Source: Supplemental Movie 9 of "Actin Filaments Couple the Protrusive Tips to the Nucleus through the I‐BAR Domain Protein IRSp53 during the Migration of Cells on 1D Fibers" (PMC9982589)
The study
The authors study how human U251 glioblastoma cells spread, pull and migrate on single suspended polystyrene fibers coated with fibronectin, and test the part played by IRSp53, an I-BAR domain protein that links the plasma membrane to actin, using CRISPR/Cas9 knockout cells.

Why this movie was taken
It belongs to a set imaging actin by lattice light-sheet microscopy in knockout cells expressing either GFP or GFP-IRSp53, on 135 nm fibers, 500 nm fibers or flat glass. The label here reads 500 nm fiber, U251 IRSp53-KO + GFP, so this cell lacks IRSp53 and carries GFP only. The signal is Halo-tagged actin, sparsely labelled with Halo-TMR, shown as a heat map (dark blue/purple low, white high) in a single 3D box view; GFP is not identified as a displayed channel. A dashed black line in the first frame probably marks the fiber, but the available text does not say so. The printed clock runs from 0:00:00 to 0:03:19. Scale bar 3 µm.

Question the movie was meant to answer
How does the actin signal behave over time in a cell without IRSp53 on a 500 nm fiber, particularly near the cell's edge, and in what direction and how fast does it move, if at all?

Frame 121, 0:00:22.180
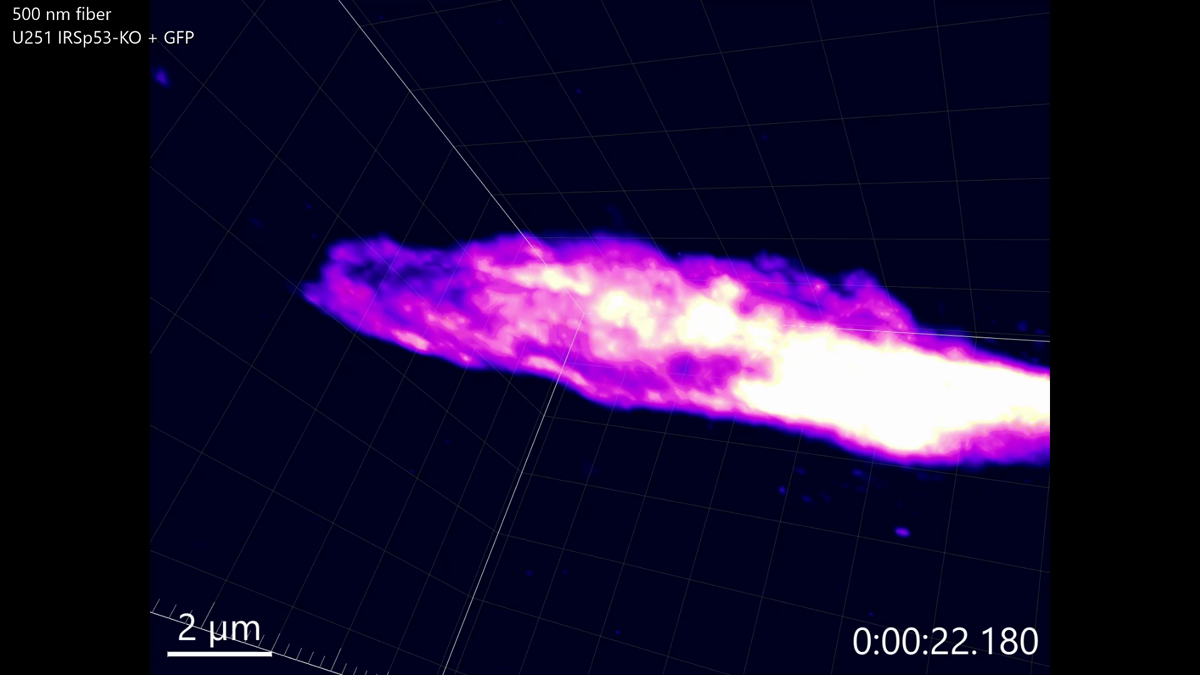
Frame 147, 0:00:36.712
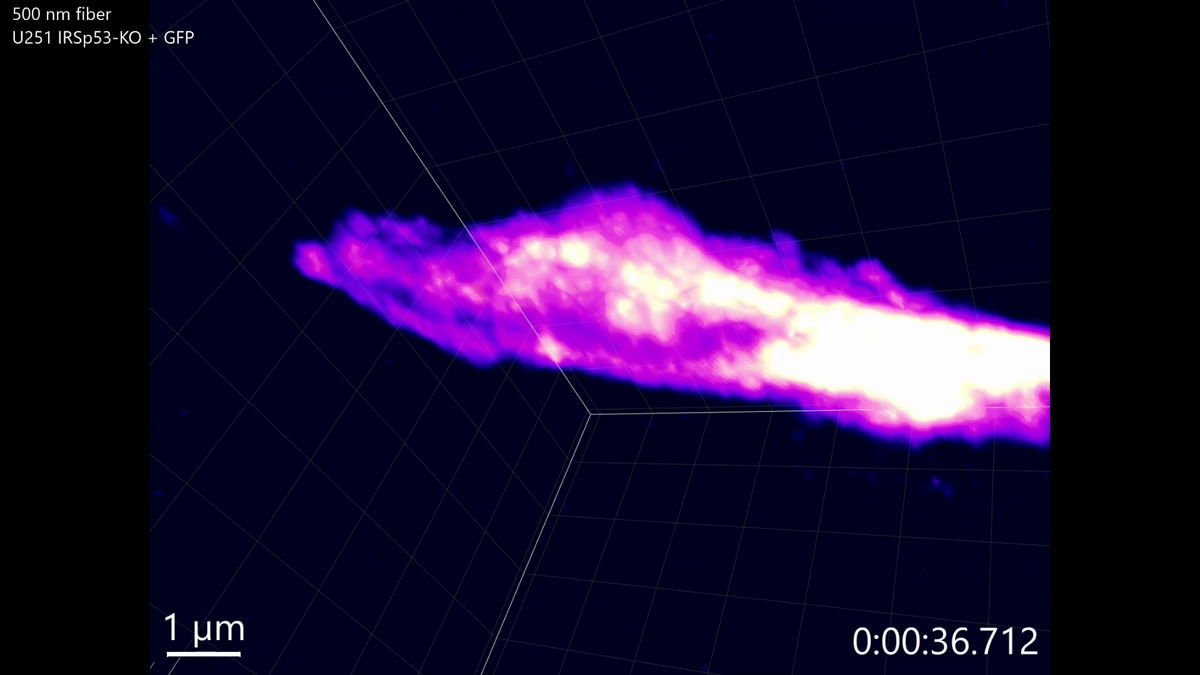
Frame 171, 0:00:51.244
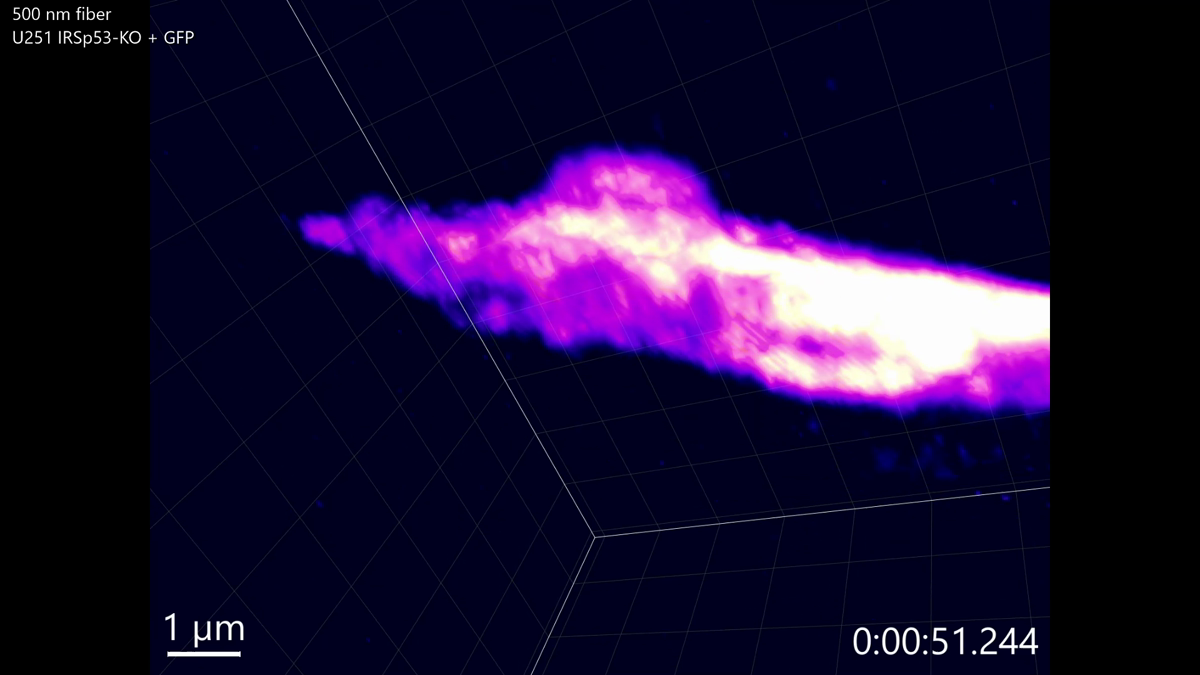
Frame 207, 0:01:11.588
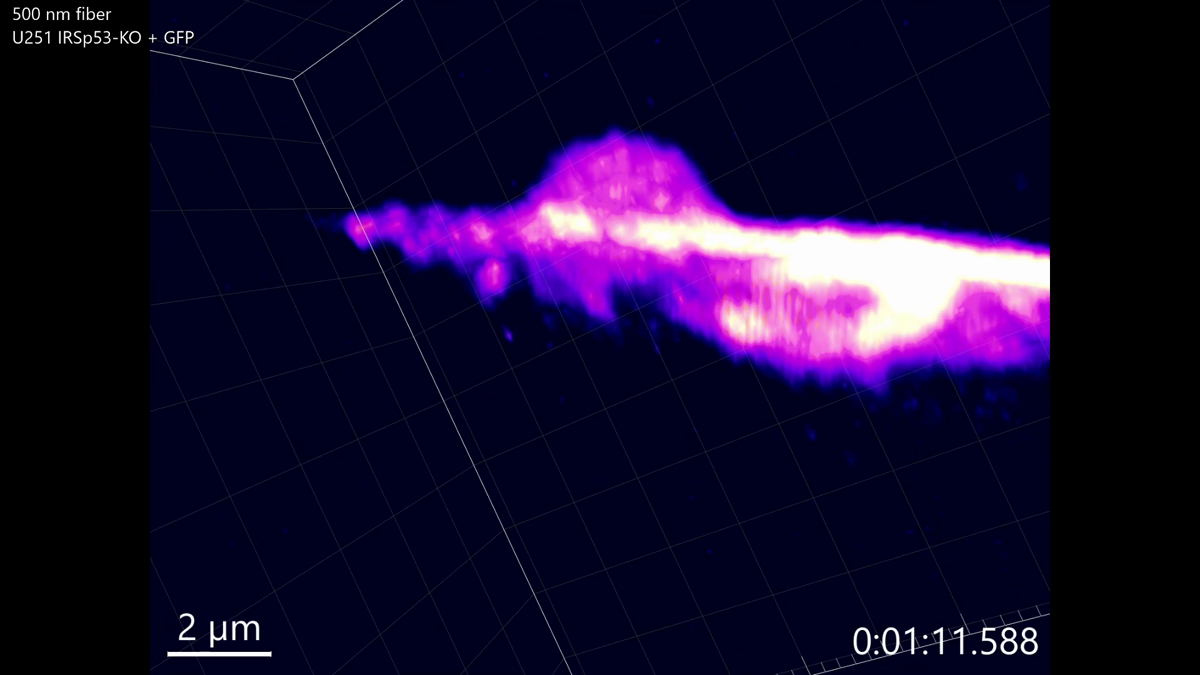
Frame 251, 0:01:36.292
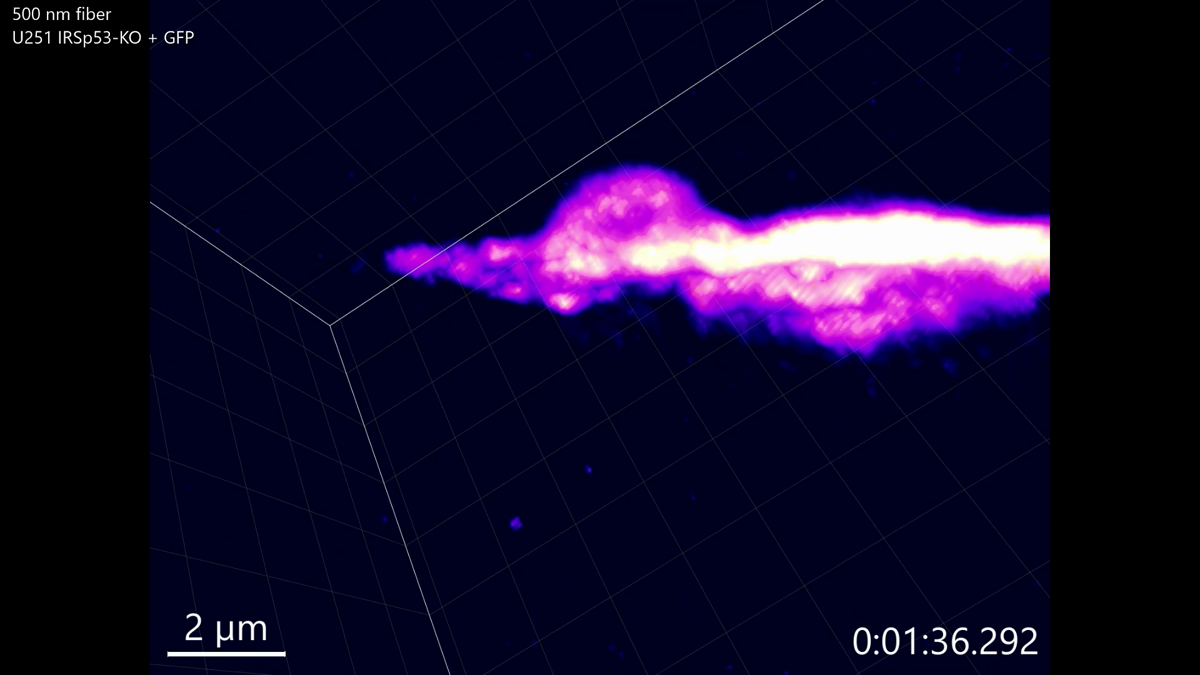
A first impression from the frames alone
Long-lived, actin-filled, one-sided dome that neither retracts nor moves along the fiber. Seen: a rounded dome about 2.5 µm wide is distinct by frame 171 and still present at the end, about 2.5 min later. Its axial position is nearly constant and its fill is mottled, with the dense axial band continuous at its base. Its absence from the smooth flank in the matched first view makes its appearance real, although its growth rate is hidden by the turning view. Established: typical blebs grow and retract within about a minute or two, and many ruffles move rearward. Inference: this could be a stalled bleb with poor cortex-membrane anchoring, a standing ruffle, or membrane bulging over an organelle or vacuole. A link to IRSp53 loss is possible but untested with one cell.

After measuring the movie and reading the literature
Side bulge is real; its birth is unclear
One cell lacking IRSp53 carries a rounded, actin-containing bulge on one side of its fiber-bound protrusion, seen in two stretches of about 70 seconds, but the movie's camera circles the cell once, so when the bulge formed, whether it grew and what it is cannot be read from this film.

What cannot be shown comes first: this movie does not reveal when the bulge formed, whether it grew, or what it contains. Those need the original fixed-view volumes, a membrane or organelle marker, and more cells.

The object itself is real. In this one cell, a glioblastoma protrusion on a 500 nm fiber without IRSp53, a smooth, mottled dome stands on one side of the actin band. It is in profile from about 0:28 to 1:36 and again from about 2:09 to 3:19. It is also visible, unlabelled, in the authors' Figure 8B, which evidently shows this cell late in the movie.

Its history is harder to read than the first reader supposed. Fitting the drawn box shows the camera making one full turn around the cell, with poor fits in some frames. At the start the dome's side faces the viewer, where a bulge hardly shows. As the camera rolls from about -29 to -80 degrees, the bulge rises smoothly from 0.11 to 0.35 of its chord, as a dome turned into view would. Rotation may not be all of it: at about 55-60 degrees from profile the early bulge is about 0.46 of its maximum and the late one about 0.60, and the late maximum is about 25% higher. The matched first and last views also differ, with a flat lower margin at t=0 and a 16 px bulge at 3:19. Growth would explain this; so would a modest roll around the fiber, since ruffles on suspended fibers coil over minutes. I cannot separate them.

Persistence has a gap. From 1:36 to about 2:04 the dome lies behind the cell. It returns on the same side within about 30 degrees, so one object is likeliest, but two stretches of about 70 s were seen, not an unbroken 2.5 min. Fixed axial position is unproved. The scale label appears rounded; Figure 8B suggests about 3.4 um, not 2.5 um.

Known biology suffices. Blebs commonly expand in 10-30 s and retract over 1-2 min, and in migrating cells they are often stabilized without much retraction. A stalled bleb or thick lobe fits; an organelle beneath the membrane is not excluded. None of five other lattice movies shows a similar dome by eye, including the one other knockout fiber cell, so a link to IRSp53 is unsupported. The paper's text, Methods and supplement captions do not mention the bulge.

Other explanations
(1) True growth after 5 s, about 50%, alone or with roll. For: flat lower margin at t=0; early bulge relatively smaller at equal angle; later maximum higher. Against: most of the rise follows camera roll. (2) Pre-existing dome rolled about 20-30 deg round the fiber, about 35%. For: face-on at t=5 s; profile maxima about 200 and not 180 deg apart; ruffles on fibers coil, with a near-full turn in about 350 s. Against: no roll was tracked, and the 20 deg excess is near the pose error. (3) Successive bulges at one site, about 15%. For: 30 s hidden. Against: same side and shape afterwards. (4) Organelle or vacuole pushing the membrane, about 25% for identity. Against: mottled signal and no clear dark lumen; a projection could fill one. (5) Rendering artefact, under 3%: keeps its 3D direction and appears in Fig 8B. (6) Consequence of IRSp53 loss, about 7%: 1 of 2 KO fiber cells, different diameters, no statistics.

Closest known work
Nearest: PMC3989058 (opened in passages), bleb review: actin assembles in blebs and may stall expansion, and in migrating cells blebs are often stabilized without significant retraction; so a non-retracting, actin-bearing bleb is known. Different: not U251, not a suspended fiber. PMC4632591 (opened in passages): expansion 10-30 s, retraction over 1-2 min after actin cortex reforms; this dome lasts at or past the upper end if it is one object. PMC10497540 (opened in passages): ruffles coil around suspended fibers, near-full turn in about 350 s, reduced coiling at low IRSp53 cited to the source; same geometry, but ruffles. PMC9982589 (source, opened): same cell in Fig 8B, bulge unmentioned. PMC8042924, PMC4522647, PMC8253594: abstracts only. No paper returned by my searches reported stable blebs from IRSp53 loss. Left as new: only one described instance on a fiber.

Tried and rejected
First pose fits and backward tracking lost lock through mirror and 90-deg box ambiguities, a random search did not settle it; replaced by velocity-limited back-face tracking. My first statement that the dome is the same 60% of maximum at equal angle early and late held only for one assumed direction (offset 20 deg); other alignments give a smaller early dome, so it is withdrawn and the probability lowered. 3D triangulation and axial tracking were not done: one-corner views do not fix scale. Speckle flow inside the dome was not measured. First repeated-frame script failed, redone.

